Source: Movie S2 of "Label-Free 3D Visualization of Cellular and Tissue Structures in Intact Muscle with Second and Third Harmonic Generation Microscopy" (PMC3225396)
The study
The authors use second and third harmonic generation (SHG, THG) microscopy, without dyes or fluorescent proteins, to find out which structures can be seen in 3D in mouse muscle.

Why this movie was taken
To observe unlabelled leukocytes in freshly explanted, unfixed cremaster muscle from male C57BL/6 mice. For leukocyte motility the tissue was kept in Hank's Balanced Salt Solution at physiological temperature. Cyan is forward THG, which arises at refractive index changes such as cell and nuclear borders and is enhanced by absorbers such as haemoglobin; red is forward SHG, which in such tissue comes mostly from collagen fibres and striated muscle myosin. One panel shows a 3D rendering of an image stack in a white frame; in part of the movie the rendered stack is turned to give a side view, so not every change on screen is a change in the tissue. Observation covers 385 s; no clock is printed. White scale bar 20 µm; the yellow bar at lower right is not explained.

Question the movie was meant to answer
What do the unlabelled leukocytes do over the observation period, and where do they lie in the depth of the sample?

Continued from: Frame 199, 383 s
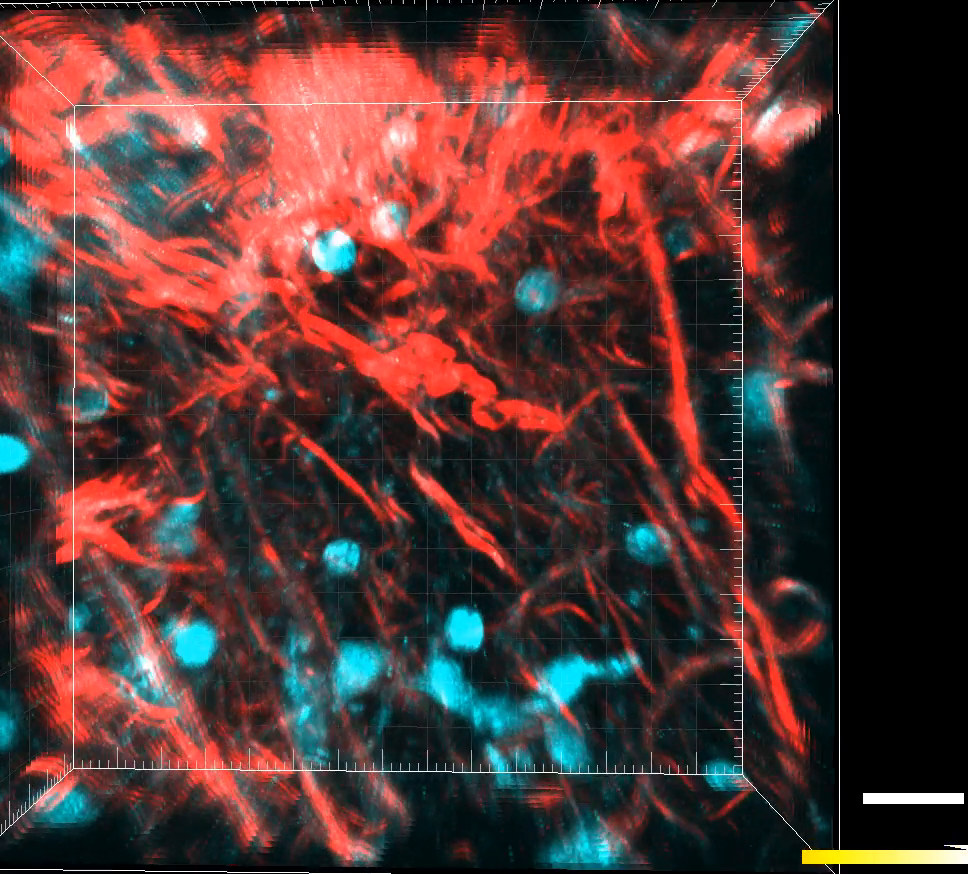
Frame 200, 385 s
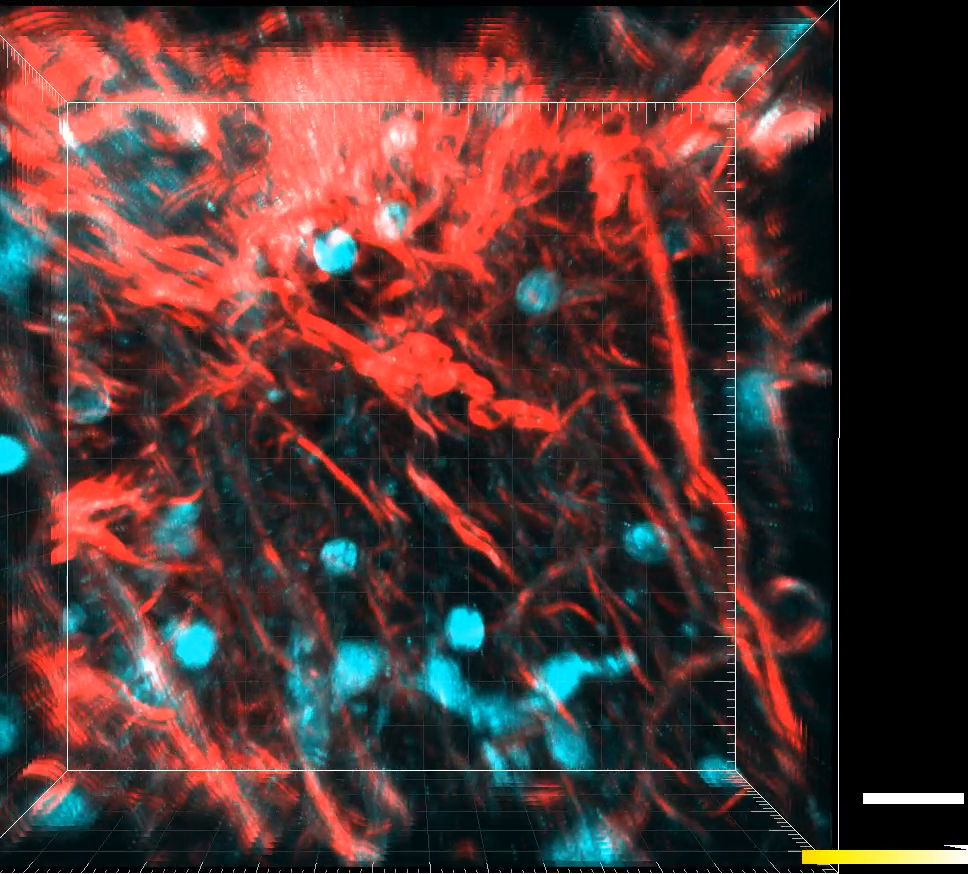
The leukocytes do not move in these last 2 s because the same stack is shown twice. The cell beside the long collagen fibre shifts only about 0.6 µm, and the round cell with internal bright patches shifts by a similar amount in the same direction, as the stack finishes turning to face-on. The marker on the yellow bar also stays put. The final view is practically identical to the one at 97 s, with the crawler in the same place, so the movie ends on the last stack of its series. This is therefore not evidence that the crawler has stopped.

The internal bright patches persist in that round cell, which makes rendering flicker less likely and suits nuclear lobes or granules, without identifying the cell type.

Over the whole movie, crawling is clear in one leukocyte, which travels about 22 µm from the tip of the dense collagen, shown once forwards face-on, once backwards from the side and once forwards again during the turn back. Most others stay in place at several depths, largely in looser matrix. Why they are still is unknown; adhesion, lack of a chemotactic cue or confinement in a vessel could each contribute.

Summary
The explanted cremaster is a layer of collagen-rich connective tissue, kept warm for imaging, in which most label-free cells stay put and one crawls. That cell, about 9 µm across and probably a leukocyte, leaves the tip of the dense collagen and travels about 22 µm net relative to its neighbours, while cells and collagen drift together by about 3 µm. It goes from mottled and round to compact, then oval, then a rimmed disc, without stopping. Actin protrusion and rear contraction probably drive it, but neither was resolved.

The movie contains one short series of about 20 stacks. They run forward almost face-on (0–95 s), the last is held while the view turns (95–195 s), then the series runs backward in side view (195–288 s) and forward again while the view turns back (288–385 s). The marker on the yellow bar follows this order, stack changes recur in mirror image, and the final view matches that at 97 s. All later crawling is therefore the same bout seen from other angles, and stillness at 95–195 s is a held image, not a pause.

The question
Most round cells only drift with the matrix, and one clearly crawls. True speed needs the acquisition times. If the stated 385 s is the span of the 20 stacks, about 20 s each, the cell averaged about 3–4 µm/min, up to about 7–8 µm/min in its longest steps; neutrophils in infected mouse footpad run at about 8 µm/min (PMC2645696). For depth, the side views show cells spread through much of a slab roughly 55 µm deep, several of them, and the crawler's path, in a looser zone between SHG-rich layers. The tissue surface is unmarked, axial blur and perspective limit exact depths, and no marker confirms that each body is a leukocyte.

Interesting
1. One cell crawls while similar neighbours stay still. This could reflect different cell types, activation or adhesion. I am confident of the difference but not of its cause. Longer time-stamped imaging in LysM-GFP or CX3CR1-GFP mice, with and without a local chemoattractant or integrin blockade, would test it.

2. Round cells differ in THG texture: some are uniformly bright, others rimmed with internal patches, and several keep their look through the series. This could separate granule-rich cells from other leukocytes; in human blood, neutrophils give stronger THG than leukocytes with few granules (PMC5109028). Depth and display saturation may contribute, and my confidence is low to moderate. Staining the same cells for Ly6G, Siglec-F, c-Kit and DNA after imaging would test it.

3. The curved, branching file keeps its arrangement across both face-on views. It could be blood cells held in a small vessel, since red cells give much stronger THG than leukocytes (PMC5109028). My confidence is low, because no wall is visible, one end body lies at another depth, and the matching views show the same stacks. CD31 and Ter119 staining, or in vivo imaging of flow with labelled dextran, would decide.

